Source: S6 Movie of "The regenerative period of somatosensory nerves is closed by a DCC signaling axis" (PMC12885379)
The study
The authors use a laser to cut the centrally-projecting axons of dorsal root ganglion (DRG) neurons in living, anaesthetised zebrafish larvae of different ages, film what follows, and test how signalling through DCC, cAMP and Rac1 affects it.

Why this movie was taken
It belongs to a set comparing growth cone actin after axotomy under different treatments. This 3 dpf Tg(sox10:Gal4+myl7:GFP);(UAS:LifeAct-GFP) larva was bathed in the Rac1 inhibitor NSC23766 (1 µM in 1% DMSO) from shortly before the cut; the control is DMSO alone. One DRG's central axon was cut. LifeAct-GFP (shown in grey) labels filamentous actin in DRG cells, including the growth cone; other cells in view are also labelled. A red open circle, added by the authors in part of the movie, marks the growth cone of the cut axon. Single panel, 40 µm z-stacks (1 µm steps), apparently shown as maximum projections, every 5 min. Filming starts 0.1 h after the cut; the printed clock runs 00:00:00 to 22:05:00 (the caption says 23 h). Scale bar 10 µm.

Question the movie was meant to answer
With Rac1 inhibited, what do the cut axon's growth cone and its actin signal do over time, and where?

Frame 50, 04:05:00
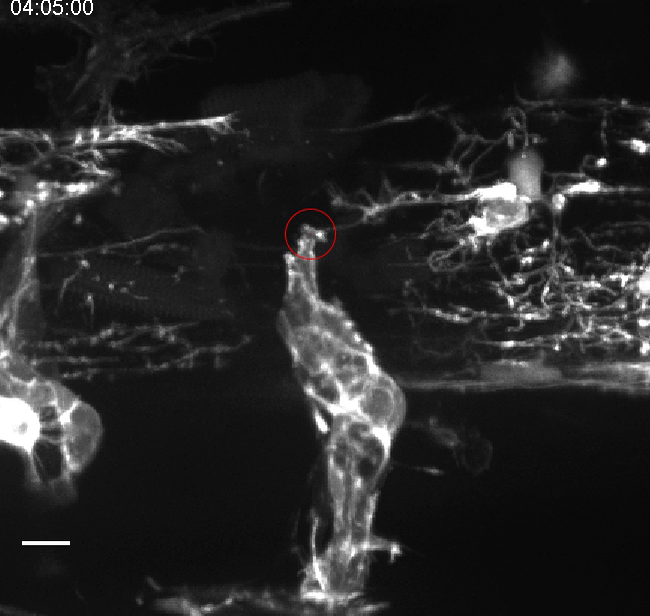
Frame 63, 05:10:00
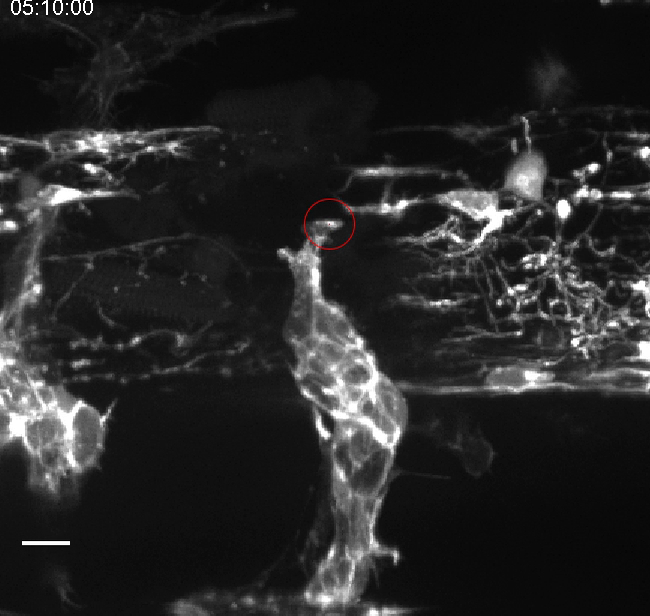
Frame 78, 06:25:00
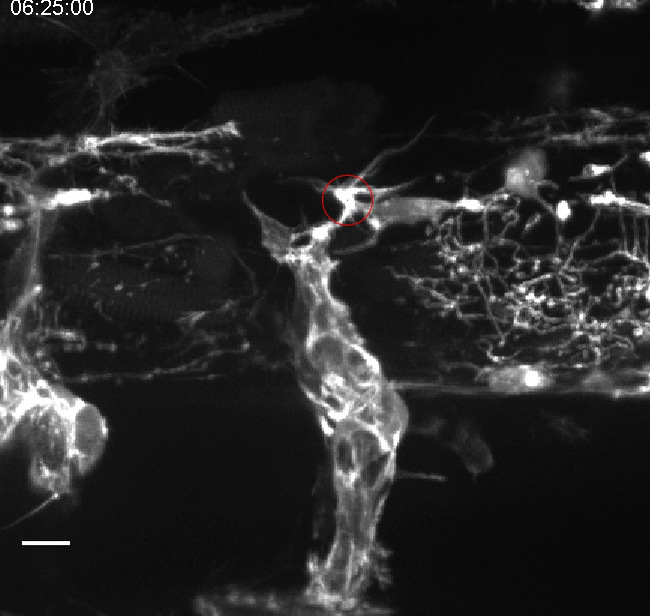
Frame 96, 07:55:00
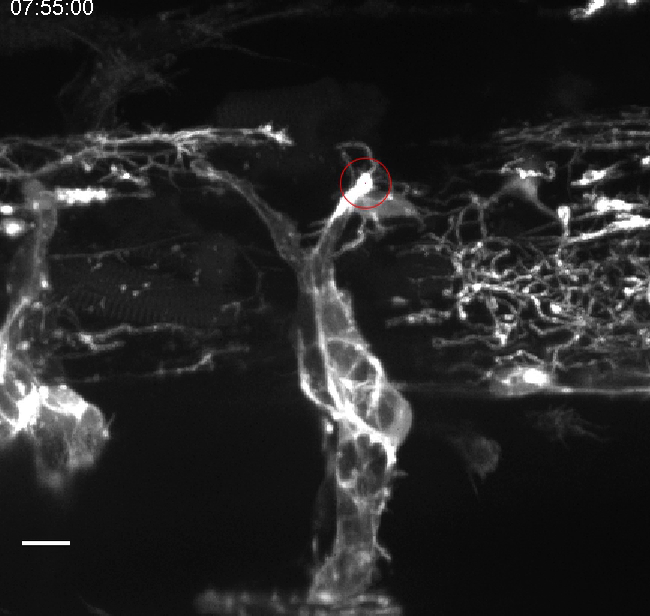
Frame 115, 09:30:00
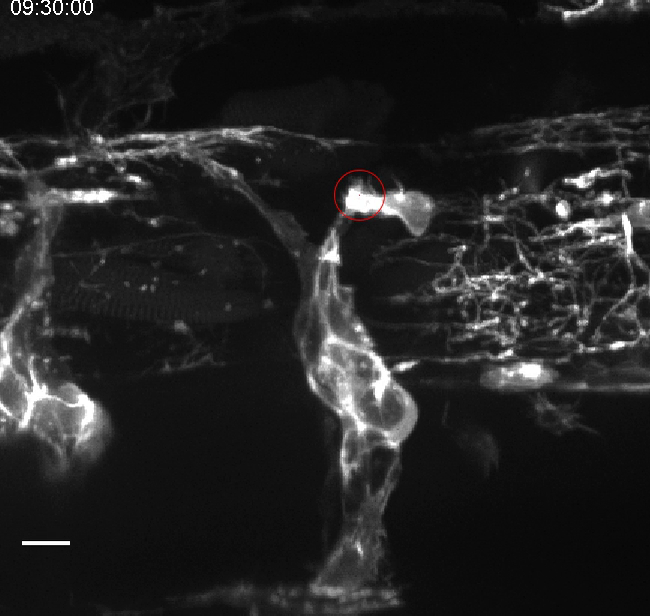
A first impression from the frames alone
A migrating probable oligodendrocyte precursor reaches the cut axon and lodges for hours, its body finally pressed against the stump. Seen: a rounded cell with rear-concentrated actin moves to the stump between 03:45 and 05:40. It stays, and after 13:15 its body pulls in toward the stump's fork with bright actin on the far side, remaining there dimly into the late frames. Established: such precursors visit the dorsal root entry zone in uninjured larvae and also refill territory after loss of neighbours. Inference: prolonged residence and movement toward the peripheral side could be injury attraction, refilling of a laser-made gap, a glial plug that blocks entry, or the start of a CNS glial cell crossing the opened boundary.

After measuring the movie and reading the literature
Central glial-like cell docks on cut sensory axon
In one zebrafish larva whose sensory axon was cut, a nearby cell that looks like a myelin-cell precursor crawls to the axon tip and stays within 6-16 µm for about 13.5 hours, and the bright actin patch scored at the axon tip appears within about 15 minutes of their first apparent touch.

Three tests that would settle this cannot be run here: a marker for the cell, its depth, and an uncut control. What follows is one cell in one larva.

A brightly labelled cell leaves the cord territory to the right, rounds up, sends forked processes ahead and reaches the cut axon. By-eye positions put it 62 µm from the marked growth cone at 03:35, 29 µm at 04:55 and 14 µm at 05:45; every later position up to 19:15 is 6-16 µm away. The first reader's arrival is right. The 'final' lodging is a return: the body was already 7-9 µm away around 07:05-08:45.

The tip's actin changes at about the same time. Processes appear to touch it at frames 65-67, and its centre goes from 89 to 253 grey levels by frame 69. At frames 112-123 a thick bright neck runs from the patch into the visitor, and in all frames 111-126 the visitor link is at least as strong as the ganglion link.

Several measurements speak against reading this as cause. The centre had reached 154 before contact. The patch dims at frames 156-180 and 205-238 with the visitor still close. The visitor link is the weaker one in most frames of 127-155 and 181-199. In S5 the tip is bright with no visitor seen there. So the axon probably owns part of the signal, and overlap in the projection remains open.

In other movies a labelled body stays close for hours in 1 of 5, processes reach the cut nerve late in 3 of 5, and none was seen in sampled frames of 1, under vehicle and drugs. Whether actin rises at contact there was not measured.

The Fig 5A NSC23766 panels and first trace look like this animal; the visitor sits unlabelled beside the growth cone and stump. The passages I read do not describe it. This one trace may be mixed; that says nothing about the group comparison.

The visit itself is largely known: the same laboratory saw precursors touch the entry zone in 6 of 6 intact larvae with this reporter, earlier after a laser breach. What is left is one long stay at a cut axon tip and an open question: whose actin is it? Single planes at frames 64-76 and 110-126 would go far to answer.

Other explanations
1. Normal developmental visit: 0.35. For: known at 48-72 hpf in intact larvae. Against: 3 dpf or older and a stay of about 13.5 h; an uncut control is missing.
2. Refilling of a gap made by the laser: 0.3, overlapping the main view. For: sparse processes above the ganglion from frame 1; sox10+ cells respond to non-sensory oligodendrocyte loss (13 animals). Against: no pre-cut frame.
3. Projection overlap without touching: 0.35. For: 40 µm maximum projection; patch brightness does not follow nearness. Against: process tips meet the growth cone and shape changes follow.
4. Bright patch wholly the axon's own invadopodium, timing coincidental: 0.4. For: patch bright while the visitor link is weak at f127-155 and f181-199; S5 has bright tip actin at about 10:45-15:45 with no visitor seen at the tip; the paper's other two NSC traces also have long peaks (I have not seen those movies). Against: rise at f67-69 and continuity at f111-126.
5. Glial plug blocking entry: 0.1, not tested; the authors use what looks like this animal as an example of a bifurcated axon.
6. Satellite or crest cell from the ganglion: 0.1. Against: arrives along the cord.
7. CNS glial cell leaving the cord: 0.05. No boundary marker; no descent seen along the root.

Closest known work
Nearest: PMC9207214 (opened), same laboratory and reporter. Same: OPCs contact the entry zone in 6 of 6 intact movies; a laser breach starts migration at about 2 h rather than 6 h, and more non-sensory OPCs come within 50 µm. Differs: 48 hpf start, no severed axon. Left as new: one example of a long stay (about 13.5 h) beside a cut 3 dpf axon tip, and its coincidence with the scored actin.
PMC6996490 (opened): LifeAct in regenerating DRG axons, actin peaks about 26 min in 6 DRG; passages found do not mention OPC contact.
PMC6362287 (abstract only): developmental invadopodia. PMC12885379: source paper (opened).

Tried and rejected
A single lodging event after 13:15: rejected, the track shows early close stay, retreat, return. Blocking plug and exit from the cord: no support found. Drug-specific attraction: not supported, since by-eye process contact also occurs under DMSO and cAMP analogues. Nearness as predictor of patch brightness: failed. Neck test: did not favour the visitor before f69, nor in most frames of 127-155 and 181-199. Not run: contact-timed actin in the other movies, correlation with S1 Data. Four searches showed nothing closer than PMC9207214; these cover titles and abstracts only.

